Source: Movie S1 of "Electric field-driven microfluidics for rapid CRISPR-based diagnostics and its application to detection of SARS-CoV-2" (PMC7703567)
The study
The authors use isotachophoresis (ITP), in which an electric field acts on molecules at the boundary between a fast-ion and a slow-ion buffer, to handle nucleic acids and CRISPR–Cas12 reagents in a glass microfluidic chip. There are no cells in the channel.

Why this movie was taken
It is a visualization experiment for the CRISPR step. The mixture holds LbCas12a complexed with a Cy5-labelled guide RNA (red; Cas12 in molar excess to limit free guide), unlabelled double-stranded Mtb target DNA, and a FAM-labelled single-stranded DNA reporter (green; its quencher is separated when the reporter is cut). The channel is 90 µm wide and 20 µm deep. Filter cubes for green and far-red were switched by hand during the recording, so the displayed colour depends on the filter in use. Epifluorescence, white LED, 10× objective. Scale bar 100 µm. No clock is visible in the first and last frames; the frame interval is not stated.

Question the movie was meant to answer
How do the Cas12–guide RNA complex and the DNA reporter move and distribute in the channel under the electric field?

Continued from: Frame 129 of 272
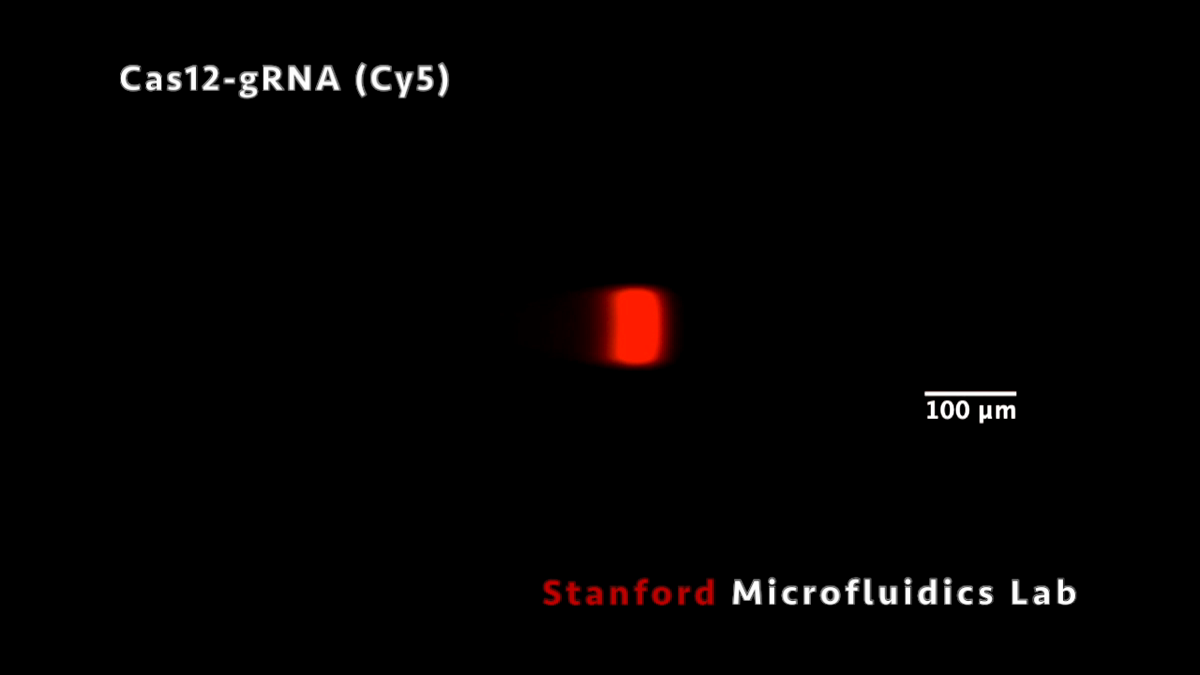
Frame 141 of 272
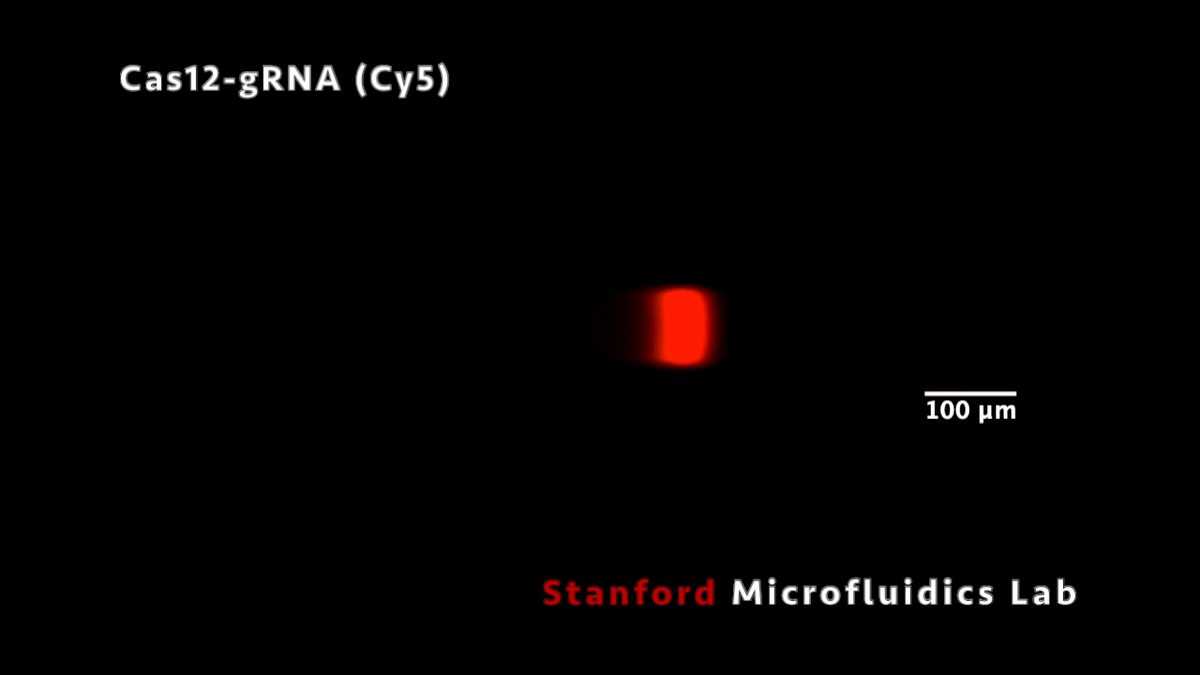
The ITP boundary stays in steady transport, carrying the guide RNA another 50 µm or so, still about 10 µm per new image. The Cy5 packet's length, rounded front and trailing tail are unchanged, so focusing still balances dispersion.

The tail adds a clue about what shapes the zone. Its faintest part narrows toward mid-channel, reaching nearly 20 µm less far back beside the walls, whereas wall-retarded complexes alone should leave a tail strongest along the sides. An etched glass channel is usually shallower there, so less guide RNA lies in the light path and dim signal vanishes first. That probably explains the taper and much of the rounded front. Any concavity left at the rear is only a micrometre or two deep, so recirculating flow, if it contributes, bends the zone very little. Cy5 gives no new information on reporter overlap or cutting.

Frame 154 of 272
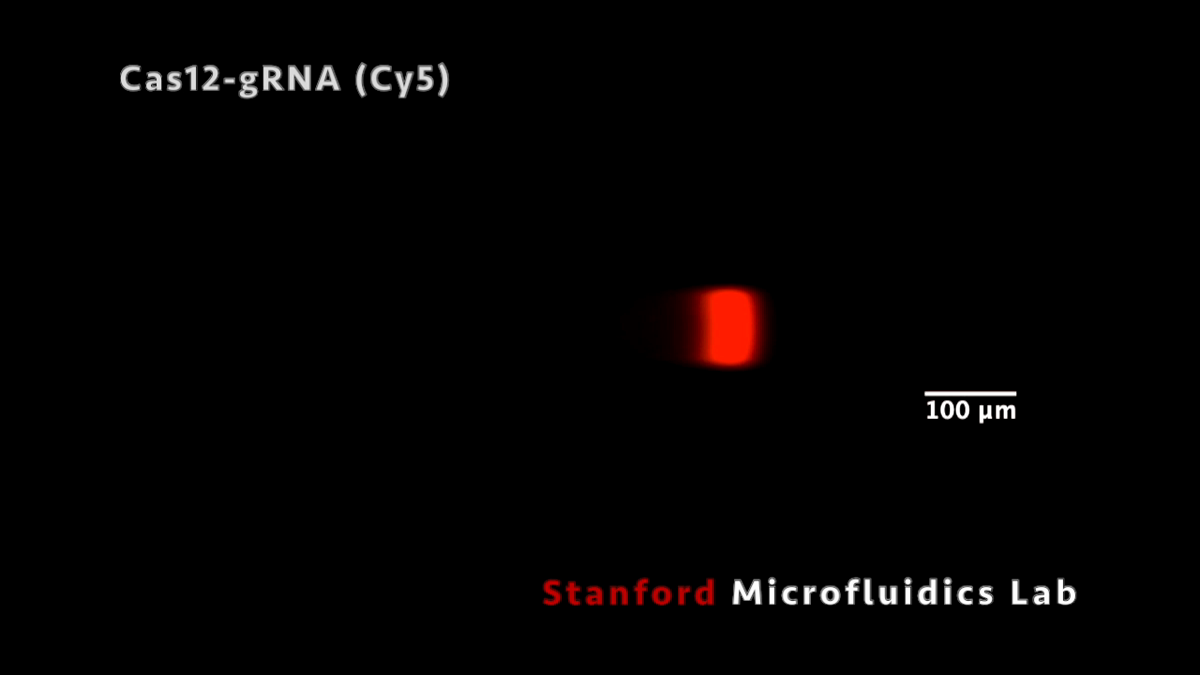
The ITP boundary keeps the guide RNA in the same steady transport, carrying it another 50 µm or so at about 4 µm per frame, with no clear change in the Cy5 packet's length, rounded front or trailing tail.

This stability shows what focusing offers the reaction. With a bright core about 50 µm long in this channel, most of the guide sits in no more than about 0.1 nL. If target and reporter share that volume, Cas12a should meet both far more often than in the bulk mixture, and the moving boundary does not dilute them along the way.

If target-free complexes make up the tail, as I guessed, target capture should gradually draw them into the core. The tail shows no clear shrinkage here, so that idea gains no support, although fresh guide could replenish it or capture may already be complete. Reporter position and cutting remain unseen in this Cy5 view.

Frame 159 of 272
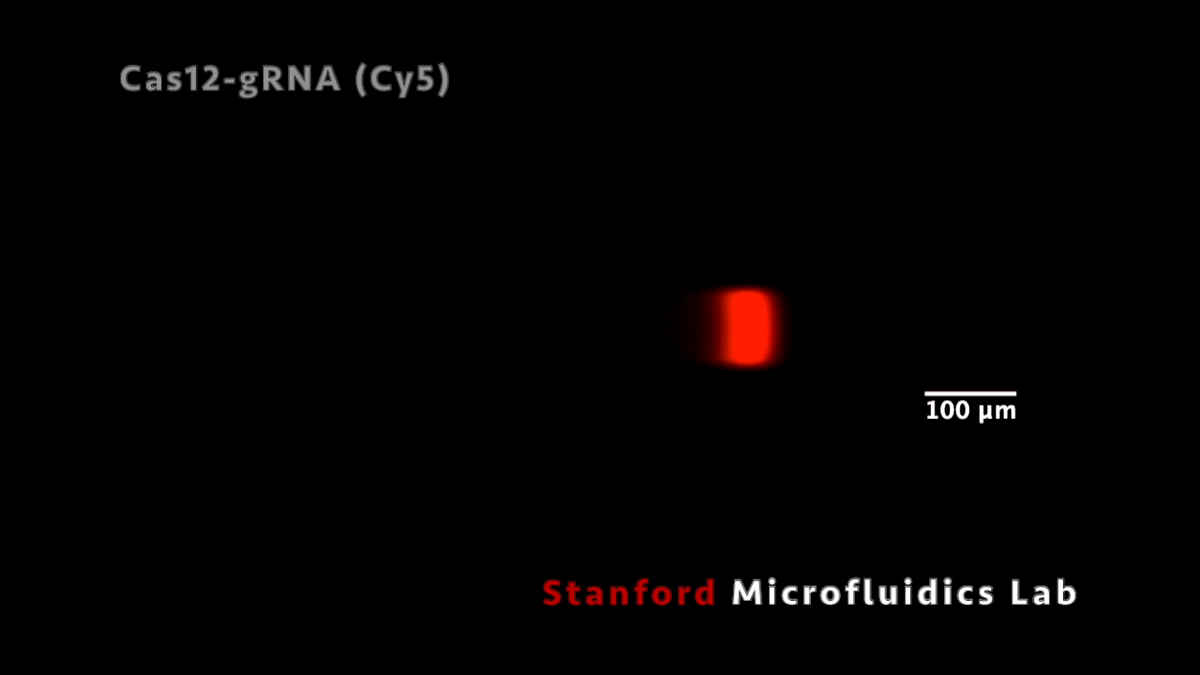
The ITP boundary is still carrying the guide RNA in the same steady transport, advancing the Cy5 packet about 20 µm, again near 4 µm per frame on average. That figure carries no information about physical speed, because each camera image is shown for two or three frames and the interval is unknown.

The bright core and rounded front persist. In the last image alone, the faintest part of the trailing tail looks slightly shorter, and total Cy5 falls by about 6% at the same moment. Target capture drawing weakly focused complexes into the core could shorten the tail, but should not dim the whole packet. Slightly less light in this image as the Cy5 view ends would do both, hiding the weakest signal first. The fading label suggests that another filter change is near, so I would not read this as a change in Cas12a or its guide.

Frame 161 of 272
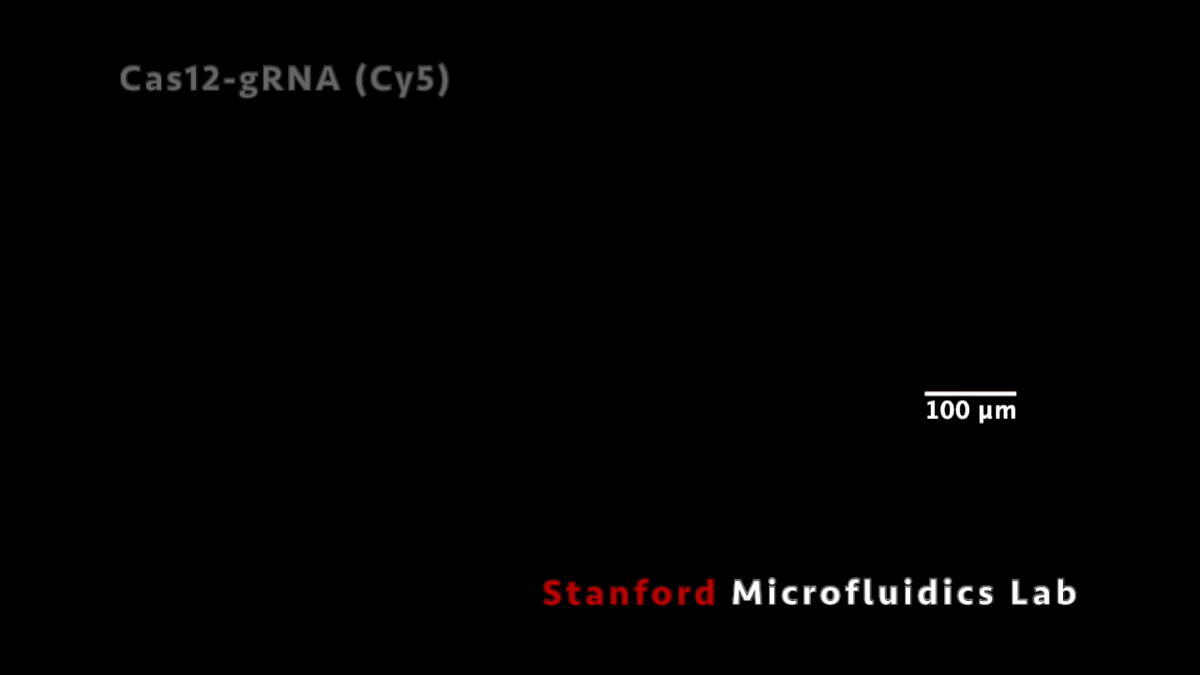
The ITP boundary has probably not released the guide RNA; the far-red view has simply ended. The Cy5 packet keeps its bright core, rounded front and trailing tail in the same place for one more frame, then disappears completely in the next. Dispersal should first leave a widening smear of guide-bearing complexes. Guide breakdown would not be expected to darken Cy5 either, since no quencher is described for this label. Whole-zone loss in one frame, as its label fades, fits the hand-switched filter.

The final Cy5 image appears to repeat the one before, so the slightly shorter tail I noted at frame 159 gains no independent support as a sign of target capture.

The dark channel says nothing about Cas12a activity. If FAM appears next, its position relative to this last Cy5 packet can test again whether the reporter shares the zone or leads it, though recording time lost during switching would blur the comparison.

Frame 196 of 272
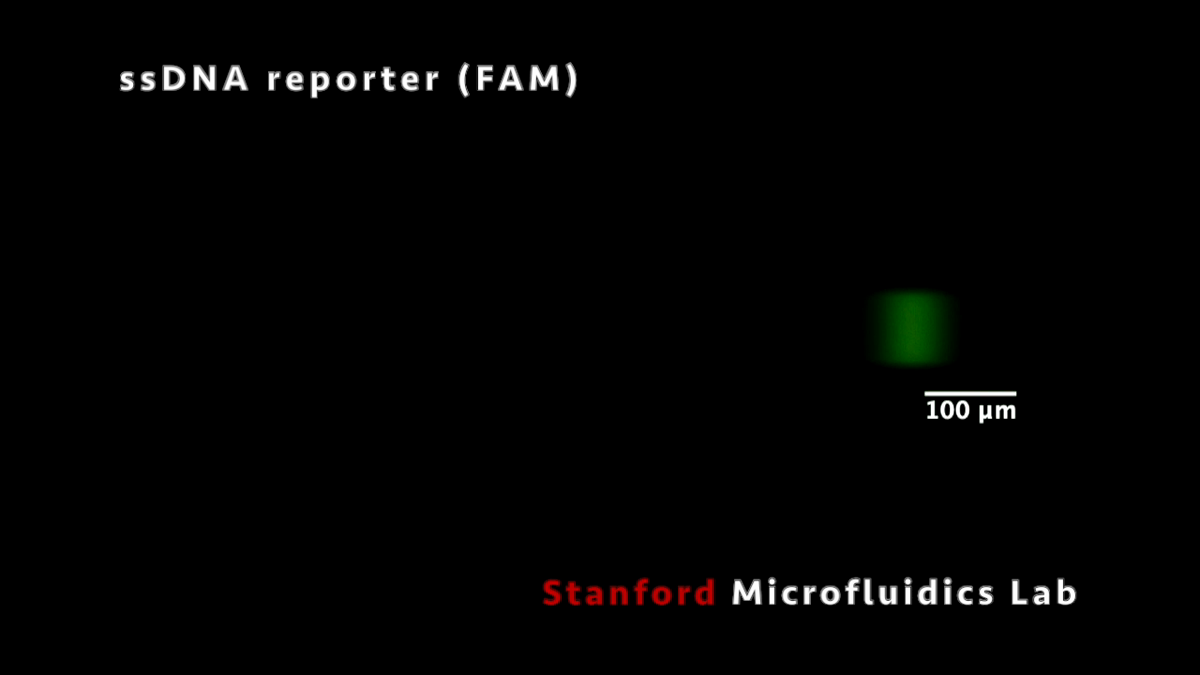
The ITP boundary still holds the reporter DNA and its dye-bearing fragments in one focused zone. FAM returns as a band across the channel, first dimly and then at full strength in the next image, and moves about 120 µm at roughly 4 µm per frame, the guide RNA's pace. It reappears about 25 µm farther on than steady transport from the last Cy5 packet predicts, again on the leading side. Together with the guide's shortfall at the previous switch, this fits a reporter peak some 15 µm ahead of the guide's plus a little lost recording time.

The reporter again spreads almost evenly fore and aft, with a brighter middle and soft ends but no visible guide-like tail. Short DNA probably diffuses faster than the bulky Cas12a complex, so the balance of focusing and diffusion could give it these broad ends.

FAM's initial brightening is the filter coming into place, so it does not measure cutting. The signal then falls steadily by about 16%, and it starts about 20% below the level at which the earlier FAM view levelled off. Cutting cannot be undone, so this should not be re-quenching. FAM rose toward mid-field and now falls beyond it, as uneven illumination would produce, with some bleaching possible.

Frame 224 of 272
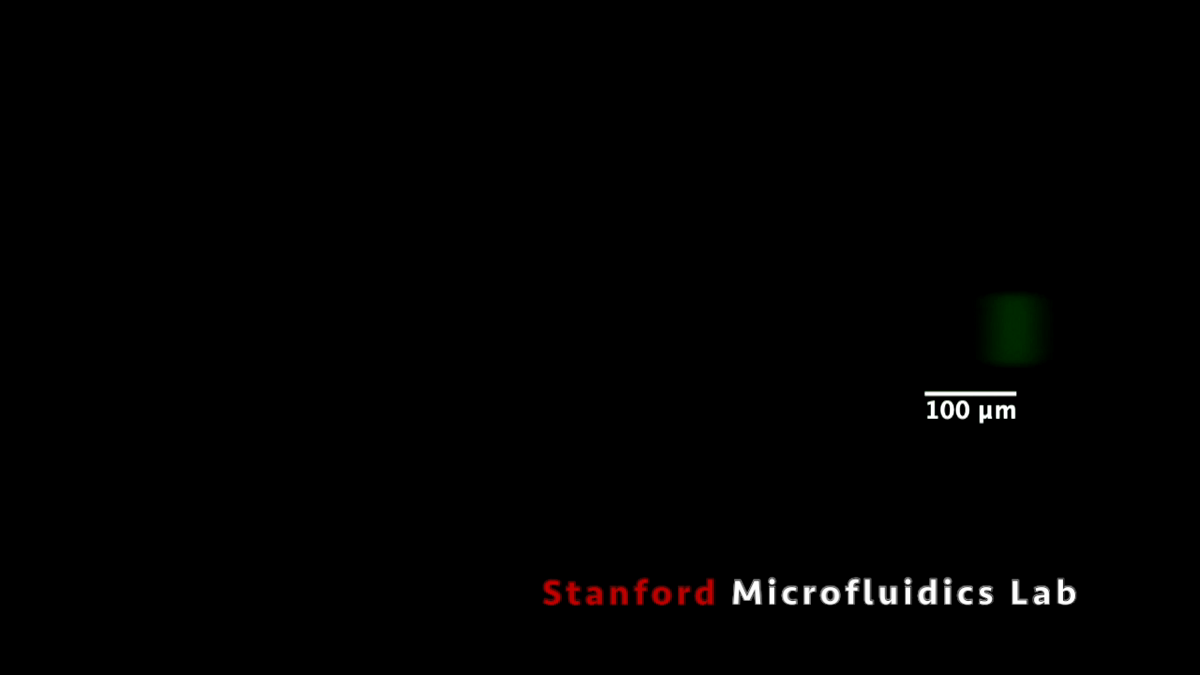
The ITP boundary keeps the reporter DNA and its dye-bearing fragments focused, carrying them another 110 µm or so at about 4 µm per frame, the pace seen throughout. The FAM zone stays nearly symmetric, with no trailing smear to suggest that cut fragments are escaping, although very faint material could go unseen.

FAM falls in two phases: a gradual decline of nearly 20% while the zone travels, then a loss of about half in the very last image. Because cutting cannot be undone, neither phase should mean that reporter is being re-quenched. Weaker illumination toward the field's edge, with some bleaching, probably explains the slow phase, and the filter moving during the last exposure the fast one. The zone's apparent shortening is then its faint ends dropping out of sight, not tighter focusing.

Any further release of dye by Cas12a is therefore smaller than this illumination trend, and the extent of cutting remains unmeasured.

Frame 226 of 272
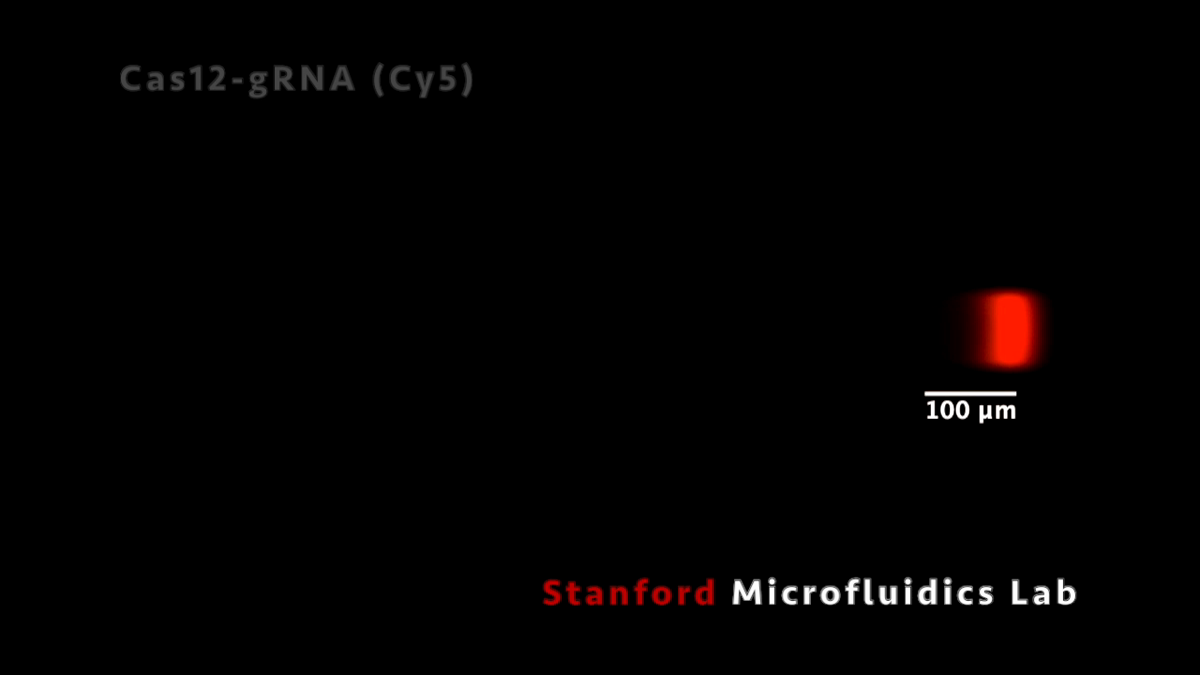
The ITP boundary still holds the guide RNA. Cy5 returns at full brightness within two frames, its bright core lying almost exactly where the FAM zone was last seen, with centres only a few micrometres apart. The two species therefore travel as strongly overlapping zones, so that Cas12a, once activated by its target, could cut reporter in the same small volume.

The coincidence in place is not a coincidence in time. The boundary moves about 10 µm between images, yet the guide shows no advance over the last FAM zone. With no recording time lost, the guide's peak would lag the reporter's by about 15 µm, the same shortfall as at the earlier change from FAM to Cy5; any lost time would enlarge it. Both changes from Cy5 to FAM instead showed an extra forward jump. A real lag, with the slower Cas12a complex nearer the trailing buffer, probably explains the pattern, but an image shift between filter cubes could too.

The guide's trailing tail also extends roughly 30 µm behind the last visible FAM, although FAM was faint enough to hide weak edges. FAM's replacement by Cy5 confirms that its fast final dimming was the view ending, not chemistry.

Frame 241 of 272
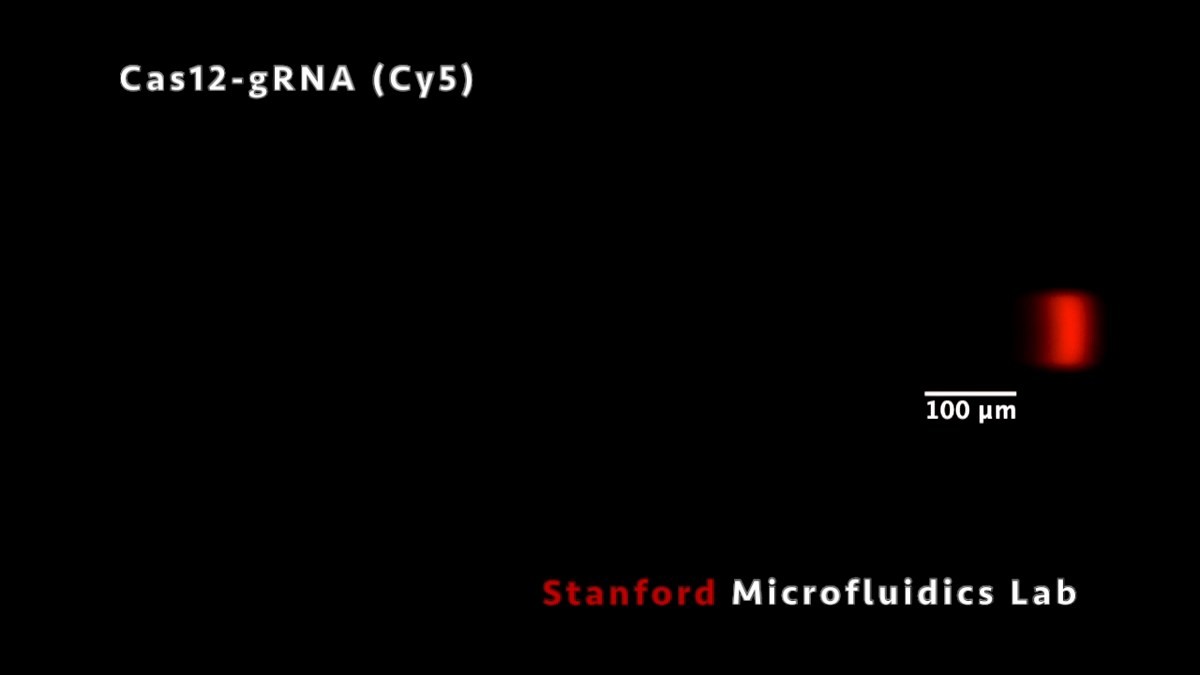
The ITP boundary keeps the guide RNA focused and carries it another 60 µm or so, at about 4.2 µm per frame, with the same 10 µm step between images as in earlier views.

The core dims and its brightest part narrows in a single image step, early in this view, then changes little; the visible tail shortens with it. Guide-bearing complexes are probably not being lost: no smear spreads behind, and both bleaching and the slow decline in illumination suspected for FAM should act gradually. A change in exposure or illumination is the likelier cause.

With less saturation, the guide shows a single peak, not separate bands, which strengthens the view that free and Cas12a-bound guide, if both are present, share one zone. The peak is about 40 µm long at half brightness, narrower than the reporter's 55 µm, as expected if the bulky complex diffuses more slowly. It falls off more slowly behind than ahead, so the guide's asymmetry is not a product of saturation. It also bows forward at mid-channel by 3 to 4 µm. Recirculating flow may contribute, although the reporter zone bowed less. Reporter cutting is not imaged here.

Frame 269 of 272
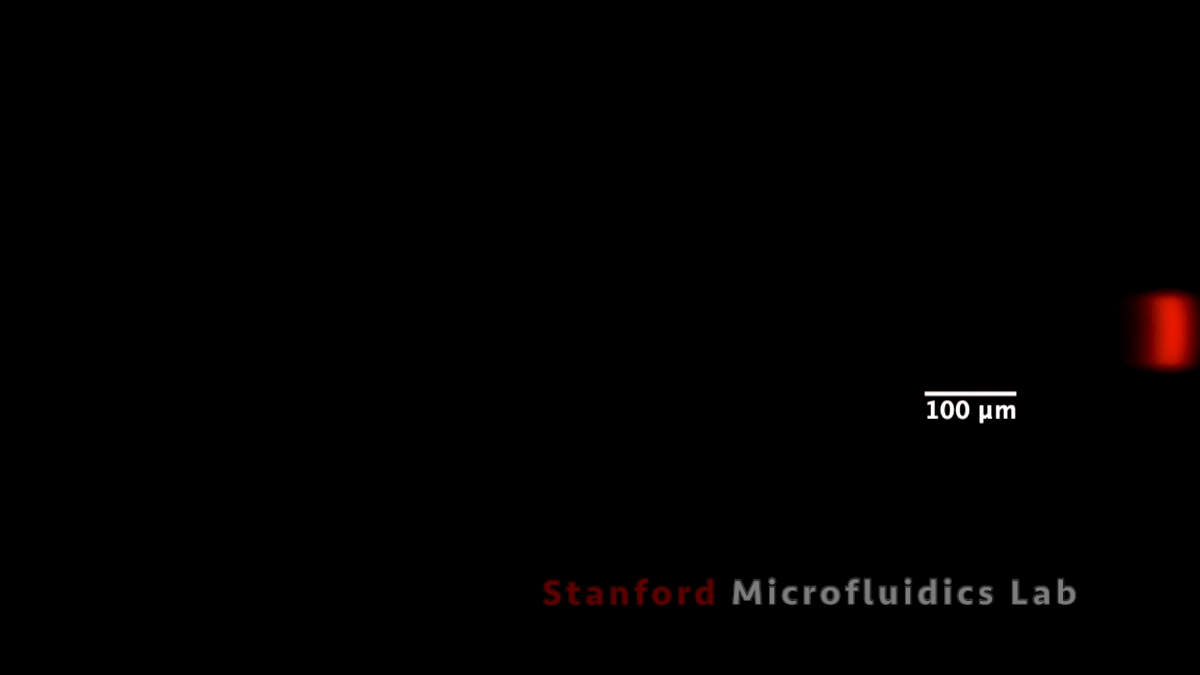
The ITP boundary carries the guide RNA, with any Cas12a bound to it, out of the field while still focused. The Cy5 packet covers about 110 µm at roughly 4 µm per frame, and its front is cut off by the edge of the view rather than dispersed. The single peak and slight forward bow persist, so focusing has balanced dispersion to the end.

The trailing side is still softer than the front, but the visible tail is much shorter than in the earlier Cy5 views. It shortened mainly when the whole packet dimmed in one step, so the faintest guide has probably dropped below the display's lower limit. This is not evidence that target capture drew the tail into the core.

Cy5 dims gradually by about 5 to 10%, which fits bleaching or the weaker edge illumination suspected for FAM. It stays bright as its label disappears, so label fading alone does not explain FAM's earlier fast losses; a filter change remains likelier.

Overall, guide and reporter took turns appearing in one moving zone, the guide's peak probably slightly behind the reporter's. That probably brings enzyme and substrate together over most of their length, but the exact offset and the extent of cutting remain unresolved.

